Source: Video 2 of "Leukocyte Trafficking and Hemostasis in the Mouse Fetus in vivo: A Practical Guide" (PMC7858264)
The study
A methods guide to intravital microscopy of the living mouse fetus. The pregnant mouse is anaesthetised, the uterus opened, and the fetus, still inside its yolk sac and connected to the placenta, is placed in a dish under a coverslip with warm superfusion buffer. Blood cells and vessels are then filmed.

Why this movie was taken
It is an example of conventional epifluorescence imaging of yolk-sac vessels in a Lyz2-GFP positive fetus. There is one panel and one colour. Green is GFP in leukocytes; the reporter is used to see neutrophils but is not fully specific to them. Weaker green is tissue autofluorescence, used to locate the vessel lumen; the method does not require a vessel stain. Gestational age, any inflammatory stimulus, frame interval and scale are not stated, and no clock or scale bar is visible in the frames supplied. Motion of the preparation can shift the image.

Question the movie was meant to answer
How do GFP-positive leukocytes behave in the yolk-sac vessels of a living fetus, both in the flowing blood and in relation to the vessel wall?

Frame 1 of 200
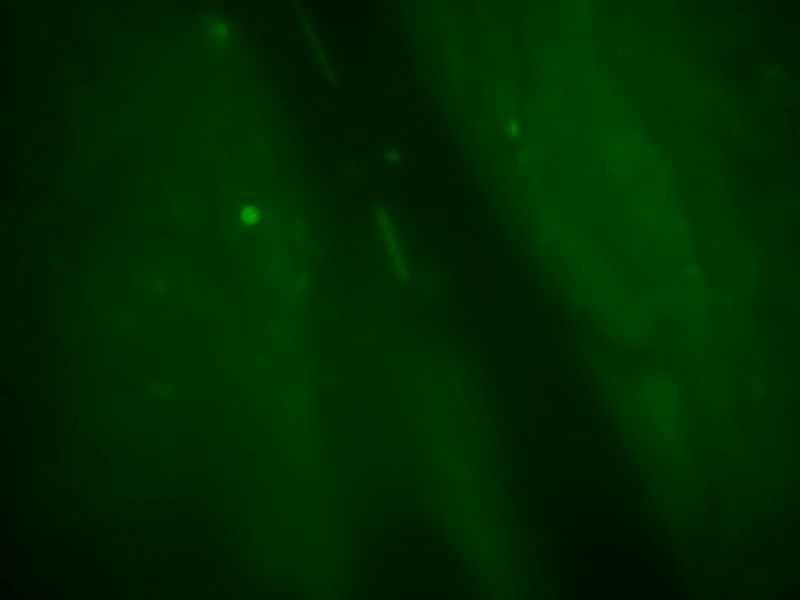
The yolk sac is perfused by fetal blood through vitelline vessels, which link it to the embryo's circulation and carry red cells, leukocytes and platelets. Here a wide vessel forms a dark lumen between autofluorescent tissue, probably because blood is weakly autofluorescent and haemoglobin absorbs light; a wedge of tissue seems to split it into two branches, although one frame cannot say whether blood divides or merges there.

Lyz2-GFP marks myeloid leukocytes, mainly neutrophils but also some monocytes and macrophages. In postnatal venules, selectins slow such cells into rolling, and chemokine-activated integrins then arrest them. Other work shows that fetal neutrophils roll and adhere poorly, improving with gestational age, so the movie asks how often these cells leave the stream to engage the wall.

The circulation is running: two GFP-positive cells are drawn into streaks along the vessel axis, at least one covering about four cell diameters within a single exposure, so they are travelling freely. Other labelled cells remain compact, including a bright round one over the tissue beside the lumen and a dimmer one within the lumen. They are slow or stationary during this exposure, but whether they are rolling, adherent or outside the vessel needs later frames.

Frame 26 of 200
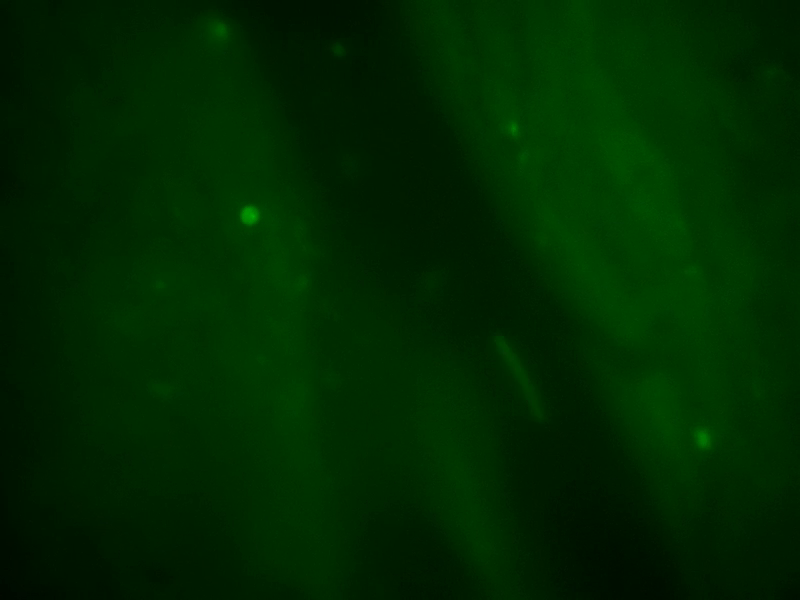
Two leukocytes are travelling slowly enough to suggest that they are rolling on the endothelium. The dim luminal cell moves about seven cell diameters along the vessel axis, on average at roughly a tenth of the pace of the fastest free cells still streaking past. Its progress is uneven: it surges to about three times its starting pace, then falls back, while a free cell crossing the same stretch of lumen keeps an even pace. Neighbouring fixed cells hold their places, which rules out drift. It is probably touching the upper or lower wall, with short-lived selectin bonds forming and breaking under the drag of blood, although contact is not resolved and a brief shift in depth would look the same. A second cell enters beside the right-hand branch and moves the same way about twice as fast; it lies over the flanking tissue, so it may be in a smaller parallel vessel.

Rolling follows flow, so blood probably passes from the two branches into the wide trunk, making this a venous confluence.

The bright round cell beside the lumen and the small cells on the opposite flank have not moved. They could be arrested leukocytes or tissue-resident macrophages. No cell is seen switching from rolling to arrest.

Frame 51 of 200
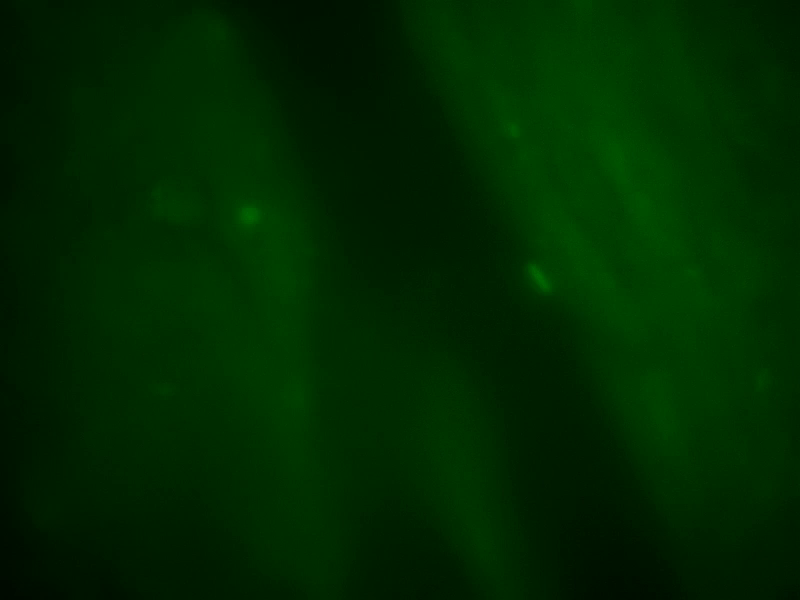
A small vein is delivering a leukocyte into the trunk. The cell previously seen beside the right-hand branch first runs parallel to the trunk, then turns across the flanking tissue and reaches the lumen margin, where it heads downstream. Following this bend without pausing, it traces a tributary too faint to see directly and strengthens the case for a venous confluence.

My earlier suggestion that this cell was rolling now looks weaker: slow flow in a narrow vessel could explain its pace. It speeds up modestly as it joins the trunk, stretching along the vessel axis, yet remains far slower than the free-flowing cells. It is either in the slow layer beside the wall or making brief endothelial contacts.

The dim luminal cell keeps its slow, steady pace until it leaves the field, so it never arrests in view. The round cell beside the lumen stays fixed; its late dimming comes with blurring, indicating lost focus rather than lost GFP.

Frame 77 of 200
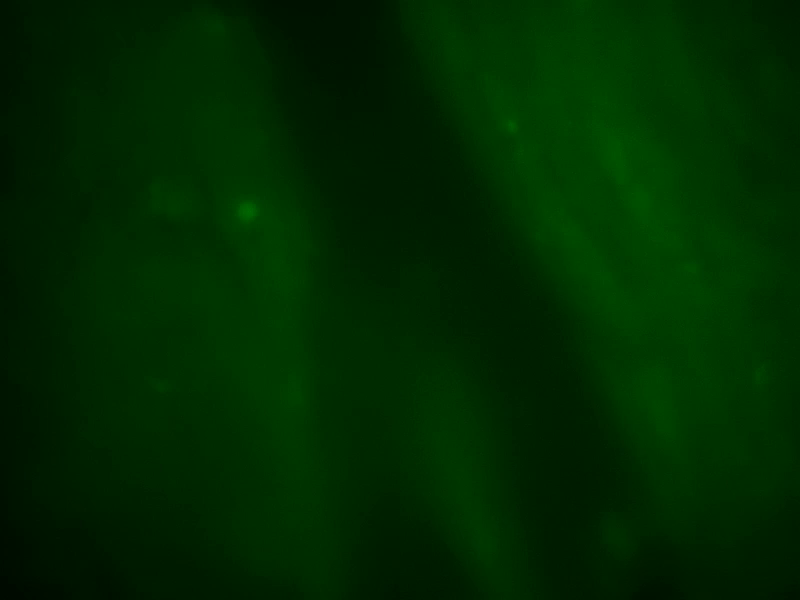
The leukocyte delivered by the small tributary stays close to the endothelium but does not arrest. It follows the trunk's lumen margin downstream, slows to roughly two-thirds of its pace and looks more compact, then accelerates to about twice that slow speed and leaves the field. The slowing could reflect a few selectin bonds forming and breaking under blood drag, the brief, unstable contact expected of fetal neutrophils. Heartbeat-driven changes in flow, or a small shift in its distance from the wall, could do the same, so this is not proof of rolling.

Fast cells still pass as faint streaks several cell diameters long, including one near the opposite margin, so travelling beside the wall does not by itself lead to capture.

The round cell beside the lumen is coming back into focus and has not moved, supporting lost focus as the cause of its dimming. A dim, defocused, apparently labelled cell now appears in the right-hand branch; its unstreaked form suggests slow motion, but its wall contact is unknown.

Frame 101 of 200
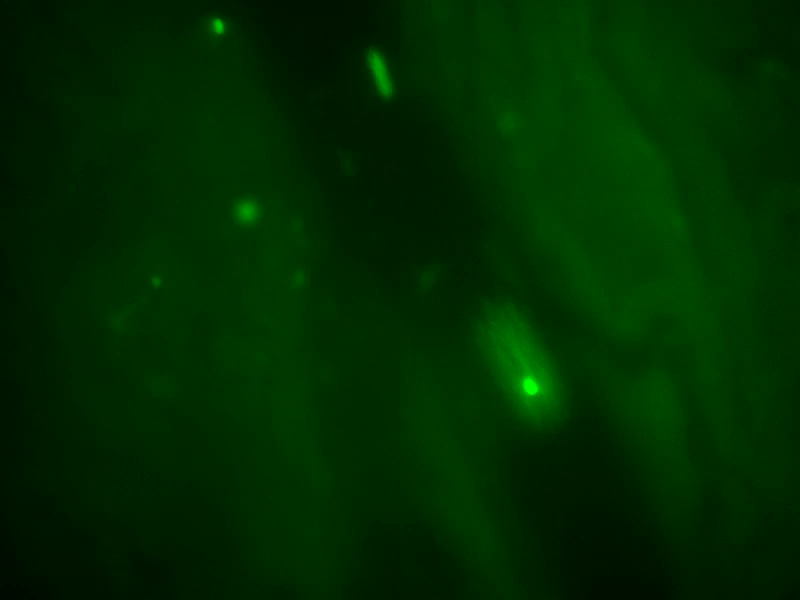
Several GFP-positive leukocytes now enter from the right-hand branch and pass into the trunk, confirming that this branch feeds it. They share the lumen at very different speeds: some smear into long streaks, one keeps a fairly steady intermediate pace, and over the last few exposures another advances only about two cell diameters while that one covers about three times the distance.

The slowest cell decelerates further and becomes compact, its last step falling to less than half the one before, without stopping. Because the intermediate cell does not slow with it, and even gains a little speed, a general fall in blood flow is unlikely. The slow cell is probably at the upper or lower wall, where drag is low and brief selectin bonds may hold it back, making it the best rolling candidate since the dim luminal cell. The broad haze around it is probably a defocused, faster cell overtaking at another depth.

Fixed cells beside the vessel, and faint stationary spots over the lumen, emerge as focus shifts, so they are not evidence of new arrest.

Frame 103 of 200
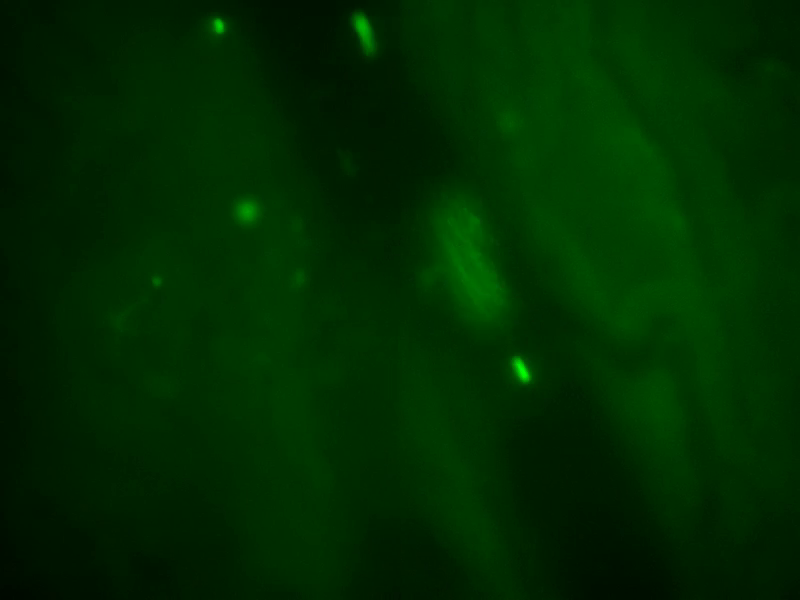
The slow leukocyte picks up again without having arrested, while a faster, defocused one overtakes it. The haze that surrounded the slow cell separates and runs downstream ahead of it, confirming that it was a different cell, or perhaps a small group, at another depth. It travels roughly six times as far as the slow cell, which advances only about one cell diameter.

The slow cell lengthens from a compact spot into a short streak, probably because it moves farther during the exposure. The intermediate cell covers nearly three times its distance but shortens slightly, so a general rise in flow does not easily explain the change. This stop-start pace fits a weak selectin bond breaking and letting the blood carry the cell on, though a disturbance from the passing cell or a small shift away from the wall could do the same.

Fine stripes within the haze may be shadows of red cells streaming past.

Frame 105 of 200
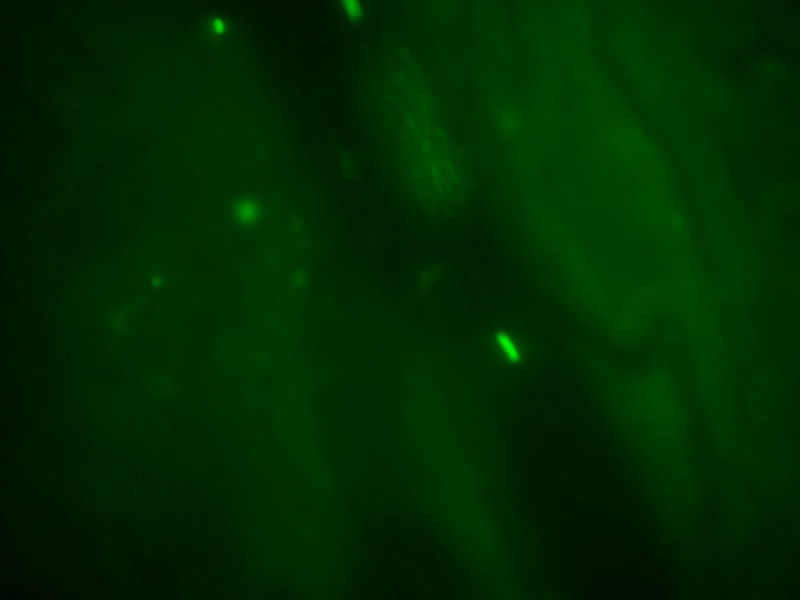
The slow leukocyte keeps gaining speed without being recaptured. It covers roughly three-quarters of the distance of the intermediate cell, which is now leaving the field, compared with just over a third before, and its streak lengthens again. If a selectin bond was holding it back, no replacement bond has yet slowed it. A small move into faster-flowing blood explains this equally well.

The defocused cell or group runs on along the trunk, about five times as far as the slow cell, while its glow becomes dimmer and longer. Its light is probably smeared over more distance or has shifted deeper. The long stripes within it have broken into short dashes and specks. That changing pattern fits red cells shadowing light from a deeper leukocyte, although several small fluorescent objects remain possible.

A faint patch beside the earlier haze stays behind in the same place, so it is a separate fixed structure, perhaps a wall-associated cell, not one shed or newly captured from the passing group.

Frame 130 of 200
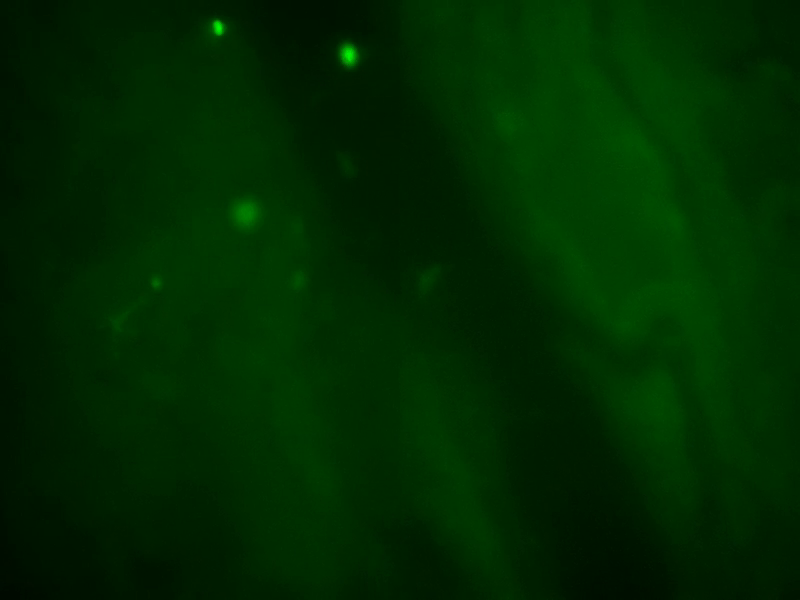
The slow leukocyte crosses most of the trunk and then brakes sharply, behaving again like a cell that meets the endothelium only intermittently. It gains speed at first, its streak lengthening as it moves farther in each exposure. Near the downstream edge of view it shortens into a round spot and almost pauses, advancing only about a third of a cell diameter in one exposure, then creeps on at roughly two-fifths of its peak speed. This is slowing, not demonstrated arrest.

New selectin bonds at the upper or lower wall could explain a second slowdown after free running. The streak becomes dimmer and broader just before braking, so the cell may instead have changed depth and entered slower blood near the wall. A general fall in flow is unlikely: a very faint, deep leukocyte runs down the trunk behind it during the braking, covering about nine cell diameters in one exposure.

The cell passes close to one faint fixed patch over the lumen without being held there. On the flank, a thin process from a small fixed cell sharpens with focus, perhaps belonging to a tissue macrophage.

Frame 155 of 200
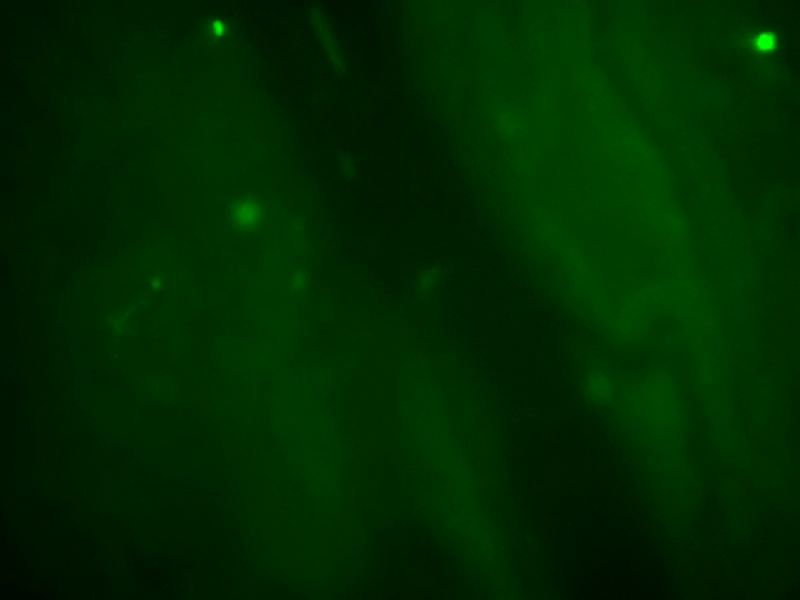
A leukocyte runs against the trunk's flow, revealing a second vessel that crosses this one. It emerges from a diffuse glow under the opposite flank, rounds a tight bend at the lumen margin as a long, curved streak, then continues in successive streaks over the lumen and the tissue wedge and leaves upstream (frames 133–147). It covers about three and a half cell diameters per exposure, less at the bend, while a trunk cell passes it the other way. Trunk blood could not carry it along this path, so it is probably in a narrow vessel overlapping the trunk.

The slow leukocyte was not captured: it lengthens slightly and leaves downstream, so its braking was another brief slowdown, not arrest.

In the trunk, a single labelled cell runs in from the right-hand branch, and its streak grows by about half as it speeds up, without hesitating beside the faint fixed patches. Converging branches or a shift toward midstream could speed it up.

A dim, round cell beside the right-hand branch progressively slows to about a third of its earlier pace, near the bend of the small tributary seen before. Narrow-vessel flow or wall contact could brake it; trunk cells keep streaking, so the cause is local.

A bright, compact leukocyte creeps in over the far flank, less than a cell diameter per exposure; rolling or slow capillary transit both fit.

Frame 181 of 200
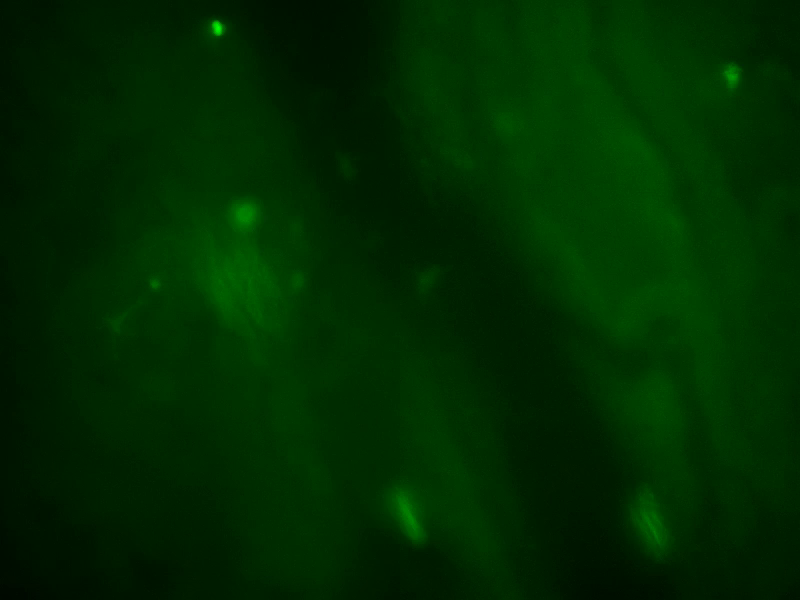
Small vessels beside the trunk keep passing leukocytes on, and a cell that looked close to capture is released. The slow cell beside the right-hand branch moves past its bend, speeds up about fourfold and runs dim and defocused down the trunk's lumen margin until it fades near the downstream end of view. A free cell overtakes it at about two and a half times its speed, so it is in slower blood near the wall or in weak contact, but it has not arrested.

The bright leukocyte over the far flank is probably passing through a small, bending vessel rather than rolling on a venule wall. It turns and moves out of view, spreading into a broad, speckled glow. This is best explained by the cell sinking out of focus behind moving red cells, not by it flattening onto endothelium. A smaller labelled cell then follows much the same route, as expected if both are confined to one capillary.

The opposite flank overlies a deeper perfused vessel. A defocused glow sharpens beside the fixed round cell, advances only about half a cell diameter, then gathers speed to about four and leaves parallel to the trunk: a deep leukocyte carried downstream. A second, striped glow now lies nearby, suggesting a cell lit from beneath flowing red cells. The fixed cell neither moves nor gains a neighbour.

A large, deep leukocyte has also crossed the trunk from the right-hand branch. New streaks lie in the left-hand branch and along the right-hand one, with no new arrest visible.

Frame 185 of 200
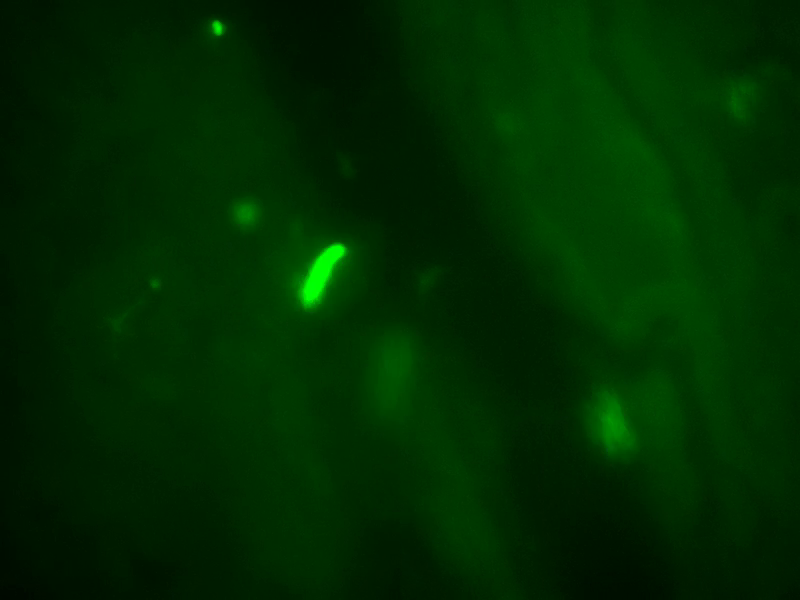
A second leukocyte is taking the vessel that carried the earlier upstream-running cell, which explains the striped glow seen under the opposite flank. That glow gives way to a hooked track: its dim limb runs on from the glow, against the trunk's flow, then a bright limb doubles back. The next, sharper streak starts where the hook ended and reaches the lumen margin, lying on the same curve that the earlier cell followed. This is probably one cell rounding a tight bend and rising from beneath the red cells into focus. The last streak is roughly half the hook's length, so the cell has probably slowed, but it does not stop.

The cells near the left-hand branch and in the right-hand branch also advance toward the trunk; the former blurs, probably moving deeper. Over the far flank, the second cell creeps on and spreads into a dim glow like its predecessor, strengthening the shared-capillary reading. The fixed cells stay put and no travelling cell arrests.

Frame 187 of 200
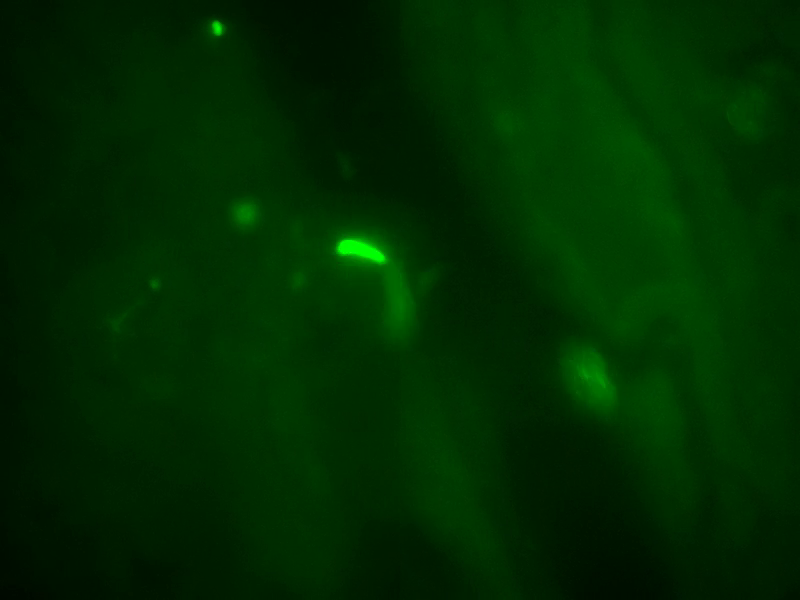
The small vessel from under the opposite flank is now carrying its leukocyte out over the trunk's lumen. The new streak begins where the last one ended, bends across the lumen and points slightly against the trunk's flow, again along the earlier upstream-running cell's path. The cell is therefore probably still inside its own looping vessel, which overlaps the trunk, and not in trunk blood. The streak is about three-quarters as long as the last, so the cell keeps slowing without stopping; the bend itself is a likely cause, because the earlier cell also slowed here, though wall contact could contribute.

The blurred left-branch cell moves about one streak length toward the trunk, and its dim track meets the bright one end to end. This most likely shows two converging cells, though a single cell sinking out of focus remains possible.

The right-branch cell advances about three cell diameters, its broader, striated glow fitting red cells passing above it. A faint spot emerges where the bright cell had been, probably unmasked from its glare, so it is not evidence of arrest.

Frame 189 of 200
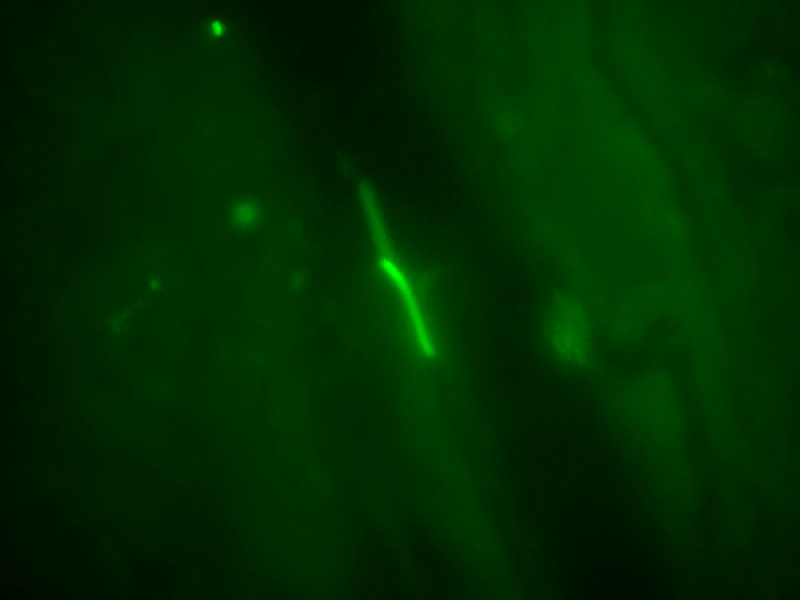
The bright leukocyte is most likely running through a separate vessel that overlaps the trunk, rather than entering trunk blood. Its new streak starts where the last ended, turns sharply and heads against the trunk's flow toward the left-hand branch, about twice as long as before, as the earlier cell did on this route. Two cells taking the same bend make a fixed vessel path much likelier than chance movement within trunk blood, and both sped up after it, so the slowing is better explained by the bend or local flow than by capture.

The left-branch leukocyte seems to continue downstream into the trunk. A narrower dim streak leaves the point where the two tracks met, passing close to a faint fixed patch without stopping there, so two cells probably passed at different depths. Exchanged identities, with the bright cell turning downstream and a new cell arriving, are not excluded by one streak but are less likely now that the earlier cell has shown the same upstream route.

The right-branch cell keeps its pace but dims, probably deepening. The far-flank glow almost vanishes, while the fixed cells hold their places, with no new arrest.

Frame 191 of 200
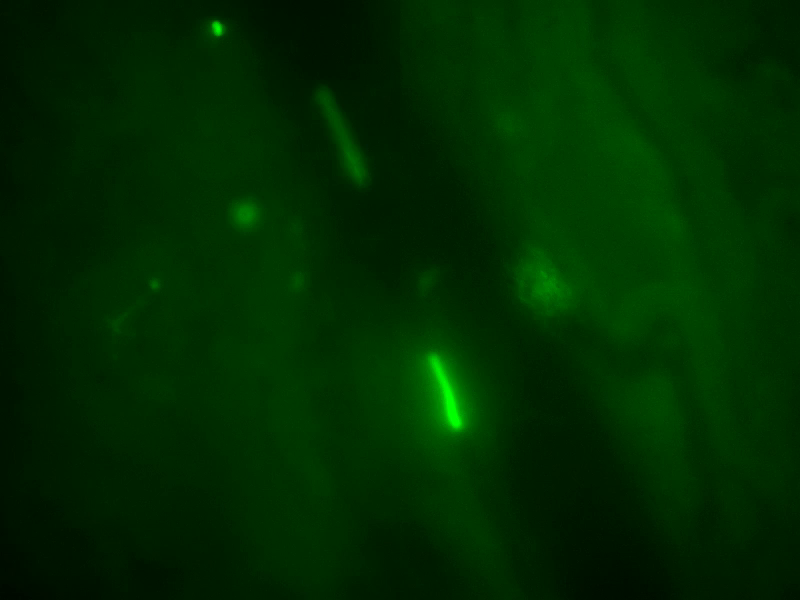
The bright leukocyte is carried on against the trunk's flow, which strongly supports a separate vessel overlapping the trunk. Its new streak starts at the far end of the last one and runs over the tissue wedge between the two branches, the earlier upstream cell's path and one trunk blood could not give it. The cell stays sharp, so this vessel probably lies above the trunk. The streak is about 70% as long as before and brightest at its leading end, as if the cell slowed during the exposure; local flow, narrowing or wall contact could each do that.

The dim leukocyte moves the opposite way, its streak starting where its last one ended and growing by about a third as the trunk takes it downstream. These diverging tracks make the exchanged-identity alternative unlikely.

The right-branch cell advances about three cell diameters toward the trunk, as in the previous exposures, its glow brighter and more speckled, probably because it has risen slightly beneath passing red cells. The faint patch re-emerges in place once the bright cell leaves, and the fixed cells hold, so passing traffic has left no new adherent cell.

